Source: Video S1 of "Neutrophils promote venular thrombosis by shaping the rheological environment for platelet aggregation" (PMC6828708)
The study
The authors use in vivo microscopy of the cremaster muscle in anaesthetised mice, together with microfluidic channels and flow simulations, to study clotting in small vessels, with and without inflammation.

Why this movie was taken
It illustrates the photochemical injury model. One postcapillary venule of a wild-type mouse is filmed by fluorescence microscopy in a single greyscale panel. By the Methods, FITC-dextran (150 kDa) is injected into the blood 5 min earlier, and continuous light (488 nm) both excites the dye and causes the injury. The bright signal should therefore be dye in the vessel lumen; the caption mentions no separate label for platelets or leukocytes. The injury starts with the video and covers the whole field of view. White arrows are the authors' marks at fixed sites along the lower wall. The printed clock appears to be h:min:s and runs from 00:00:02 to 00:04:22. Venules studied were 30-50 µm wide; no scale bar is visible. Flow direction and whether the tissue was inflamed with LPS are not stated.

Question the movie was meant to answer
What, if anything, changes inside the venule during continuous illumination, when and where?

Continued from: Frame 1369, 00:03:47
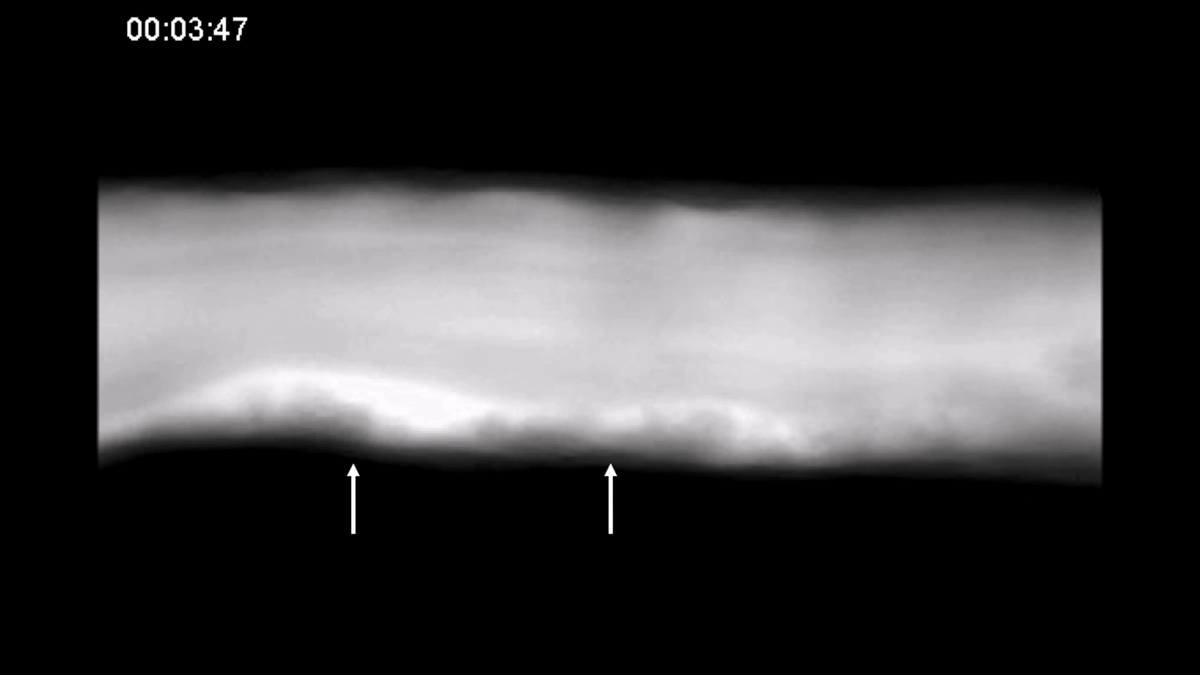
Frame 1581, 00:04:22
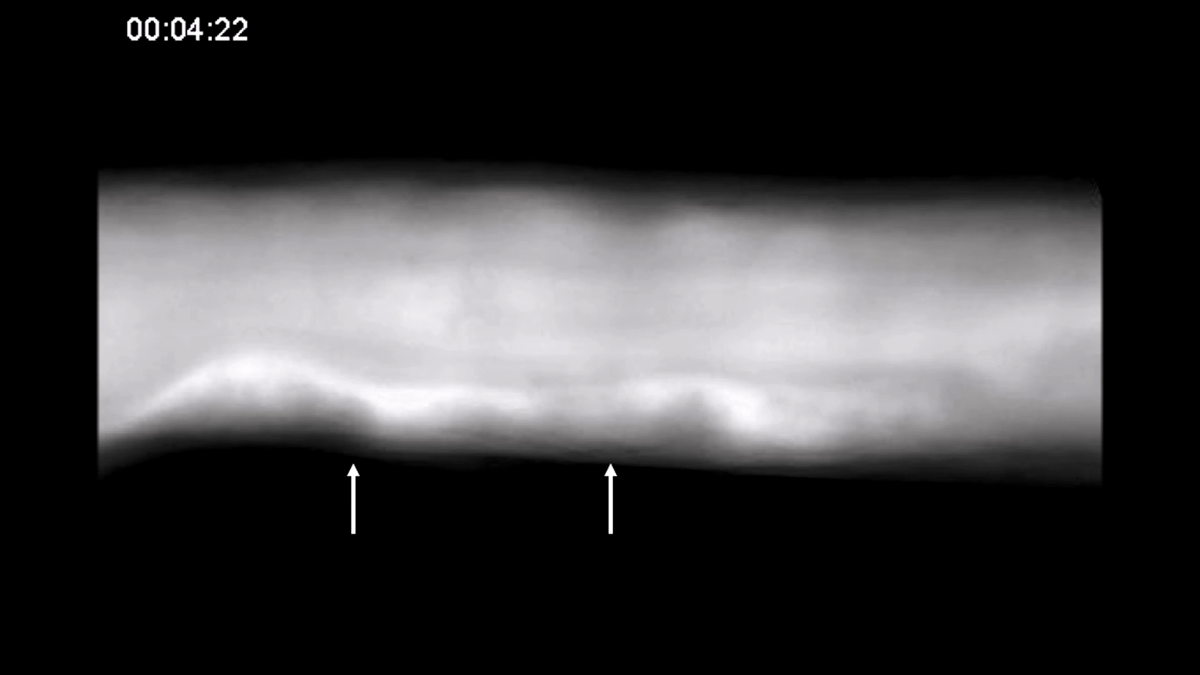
The venule ends the movie partly lined by adherent material but not blocked, probably because platelets stay in wall-attached aggregates while blood keeps much of the lumen clear. The deposits are still growing. On the flank of the first mound away from the second arrow, the bright FITC-dextran layer rises from about 24% to 28% of the vessel's width, through repeated focal cycles, while at the first arrow itself its height has levelled off. The body past the second arrow also thickens, with lower lumps between.

At 4:19, with both side walls sharp, only the first mound projects clearly, so the other lumps still seem to lie at another depth around the tube. The mid-vessel cluster and the specks above the first arrow recur, supporting attachment to the near or far wall. The lobed mass at the far end persists and extends toward the second arrow, so less of the lumen looks clear there.

Plasma pools most brightly on the same side of the first mound and of the body past the second arrow, perhaps in their lee, although flow direction is unknown. No dye leak is evident. Overall, the build-up was patchy although the whole field was illuminated, suggesting that local wall shape, flow or pre-existing adherent cells bias where it forms; this movie cannot separate them.

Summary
The venule is a thin endothelial tube whose lining normally keeps blood from clotting. FITC-dextran marks plasma, so cells stuck to the wall appear as dye-free gaps. The exciting light probably injures endothelium through reactive oxygen species, making it adhesive to platelets. Within the first second a low mound, capped by bright plasma, already lay just beyond the first arrow, so it probably predates the injury. By 0:52 its summit had shifted to the arrow, but growth is not secure. From about 1:30 its cap brightened clearly. A second body stood just before the second arrow, and a third site developed past that arrow. The first deposit then spread away from the second arrow by about two thirds of a vessel width, and its bright layer on that flank rose from about 17% of the vessel's width near 2:20 to 28% at 4:22. Dark specks appeared on the near or far wall from 1:00, a compact cluster between the arrows by 3:40, and a lobed mass at the far end of the segment from about 2:44-3:18. The kymograph, just beyond the first arrow, shows the plasma brightening while the dark wall edge shifts back and forth with tissue movement. The authors' caption marks the arrows as sites of first platelet adherence, so platelets are the likeliest cells, but leukocytes could contribute.

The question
Largely answered for where and roughly when. Dye-excluding bodies, probably thrombi, build up at both marked sites on the lower wall, on the near or far wall, and at the far end of the segment, while the opposite side wall shows no clear build-up. Growth is secure from about 1:30 and continues to the end; compare 0:05, 1:44, 2:44, 3:47 and 4:22. It is patchy although the whole field is illuminated, and it does not occlude the venule. In the paper's companion movie with labelled platelets in unstimulated tissue (Video S2), build-up in an illuminated venule is also patchy and strongest where a capillary joins it. Tissue movement blurs exact onset. This movie cannot identify the cells, flow direction or inflammatory state, nor show what selects these sites.

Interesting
1. The first deposit grows around a bump that was present as illumination began. Wall shape, or cells already adherent, may seed clotting. In microfluidic stenoses, local shear gradients are enough to trigger aggregation of platelets (PMC3806794). Moderately sure of the overlap, unsure of cause. Test: label platelets and leukocytes before illumination, map wall shape in three dimensions, and repeat across venules.

2. Growth is directional. The first mound extends away from the second arrow, while plasma pools brightest on its other side. If that pool is a sheltered lee, the mound may be growing upstream; the dextran could instead be held in loose aggregates. Sure of the growth and brightening, unsure of mechanism. Test: track beads and red cells for flow direction, and measure dextran recovery after local bleaching.

3. No leak is evident despite apparent adhesion, so endothelium may become adhesive before its barrier fails for 150 kDa dextran. In other work this type of injury leaves the endothelium in place (PMC2788699). Low confidence, because the surroundings are clipped to black and could hide faint dye. Test: use unclipped images, smaller dextrans, and von Willebrand factor and junction labels.

